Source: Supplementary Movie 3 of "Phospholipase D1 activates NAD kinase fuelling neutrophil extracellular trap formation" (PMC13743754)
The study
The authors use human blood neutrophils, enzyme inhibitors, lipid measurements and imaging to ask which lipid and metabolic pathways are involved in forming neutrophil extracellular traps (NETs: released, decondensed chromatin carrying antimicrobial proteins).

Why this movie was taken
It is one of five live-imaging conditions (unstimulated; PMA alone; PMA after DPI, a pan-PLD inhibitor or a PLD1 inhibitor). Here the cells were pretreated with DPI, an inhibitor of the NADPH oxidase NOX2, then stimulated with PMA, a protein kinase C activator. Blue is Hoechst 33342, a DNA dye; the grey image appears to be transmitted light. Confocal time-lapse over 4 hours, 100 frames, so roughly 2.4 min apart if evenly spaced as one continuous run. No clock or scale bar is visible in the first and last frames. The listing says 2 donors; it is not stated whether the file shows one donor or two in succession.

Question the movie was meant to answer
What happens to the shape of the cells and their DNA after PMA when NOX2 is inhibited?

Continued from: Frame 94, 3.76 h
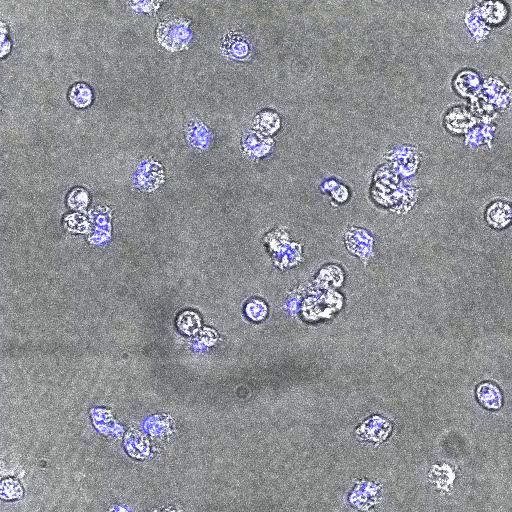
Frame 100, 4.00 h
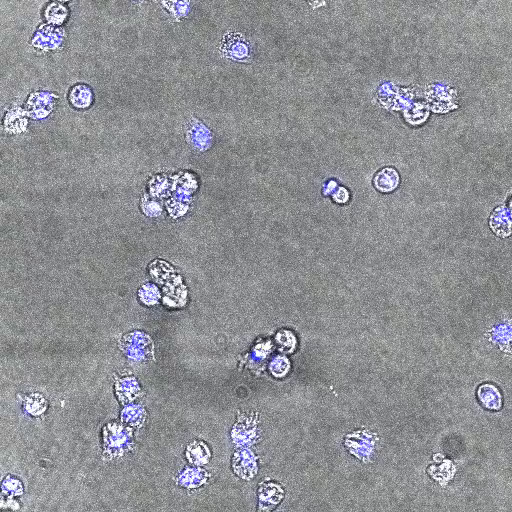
By four hours under DPI, the fringed neutrophils still pull and release their partners, while the smooth ones are passive cargo. The smooth pair beside the stuck body shows this best. Crawlers crowd over both cells and open into a chain; one smooth cell goes with them, over 30 µm in about 12 minutes, while keeping its round outline. Its partner is let go and remains within about 1 µm of where it sat before they came. Two cells that look alike behaved differently only according to which stayed gripped, the clearest support yet for hauling by crawlers. The central clump first takes in the passive smooth cell beside it, then splits within minutes into two groups that separate, so I overstated how lasting these mixed contacts were. Most isolated cells now hardly move.

The stuck body remains in two pieces, with Hoechst now mostly in one, fitting fragmentation of a dying cell without visible engulfment.

The upper-middle nucleus keeps its reduced area even after neighbours touched it and left, and the stationary cell above keeps its ring-like nucleus. Bright Hoechst in the lower central group is compact, possibly a condensed nucleus. No NET appeared in this field over the whole movie, whereas most separable nuclei in the PMA-alone movie end as large swollen discs. This fits NOX2-dependent NET formation, but DPI's other targets limit that conclusion.

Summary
Neutrophils crawl by pushing actin at the front, gripping the surface and contracting the rear. PMA normally also drives protein kinase C to activate NOX2, whose oxidants help free elastase, which degrades F-actin and then helps loosen chromatin (PMC4471680); DPI should close that branch. The cells were already spread and ruffled at 0.00 h, unlike the round cells of the unstimulated movie. They crawled in short runs, reversed, overlapped and separated while their lobes spread and regrouped. Single cells moved at a median of about 0.3 to 0.5 µm/min in the first half hour, about 1 to 1.7 between 1.2 and 3.2 h, then about 0.5 and finally 0.2. The broad nucleus in the upper middle kept a steady area from about 0.85 to 2.3 h, then shrank by about a third as its cell retracted. One cell near the right edge became a smooth oval at about 2 h and never left its place; from about 2.6 h more cells rounded, and from about 3 h several probably blebbed. By 3.2–4 h round cells sat in mixed clumps, where fringed crawlers hauled them. One stuck refractile body, probably a dying cell, pinched in two by 3.2 h. No NET appeared in this field. The same immobile landmarks persist from start to end, which supports one continuous run of a single field.

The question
With NOX2 inhibited, PMA-treated neutrophils first stayed fringed, deformable and motile, then a growing share rounded up and clumped. Their DNA stayed within cell outlines, with no sustained nuclear swelling or extracellular cloud. The PMA-alone movie gives the contrast: its cells hardly moved, and typical nuclear area nearly doubled from about 1.8 h, leaving most separable nuclei as large discs, while here the typical Hoechst area fell by nearly half. Bleaching explains little of that fall, because the stationary ring-nucleus cell changed only slightly; rounding and retraction probably explain most. The movie answers the descriptive question clearly for DNA release, but less so for finer chromatin changes, because lobes blur as cells turn or leave focus. It only partly supports a need for NOX2: DPI hits other flavoenzymes, and it is not stated whether the compared cells share a donor. Without a membrane-impermeant dye, it cannot show late viability.

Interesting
First, late neutrophils divide into fringed crawlers and smooth passive cells. From 3.8 to 4.0 h crawlers carried one member of a smooth pair over 30 µm and left the other where it was. A refractile body likewise rested until neighbours gripped it at about 2.2 h, and was later hauled to the centre. Hauling is well supported; why smooth cells stop spreading is unknown. Annexin V, an impermeant DNA dye, actin imaging and CD11b/CD18 blockade would separate lost adhesion from early death.

Second, bright, knobbly outlines and rounded protrusions became common after about 3 h, and the bright, low-Hoechst structures behind this look did not increase in the unstimulated, PMA-alone or PLD-inhibitor movies. Neutrophils also repeatedly touched the stuck refractile body, yet none visibly engulfed it, even after it split. Apoptosis instead of NET formation is a reasonable guess, but blebbing is judged by shape alone and DPI toxicity is possible. Caspase-3 and annexin V reporters, with DPI-only cells and an independent NOX2 block, would test this.

Third, one upper cell stayed within about 2 µm from 0.00 to 4.00 h, with a compact nucleus that looks ring-like at 2.02 and 4.00 h. It might be an unusually adherent neutrophil or another leukocyte. Its persistence is clear; its identity is a guess. CD16, CD66b, Siglec-8 and CD14 staining with three-dimensional imaging would test this.

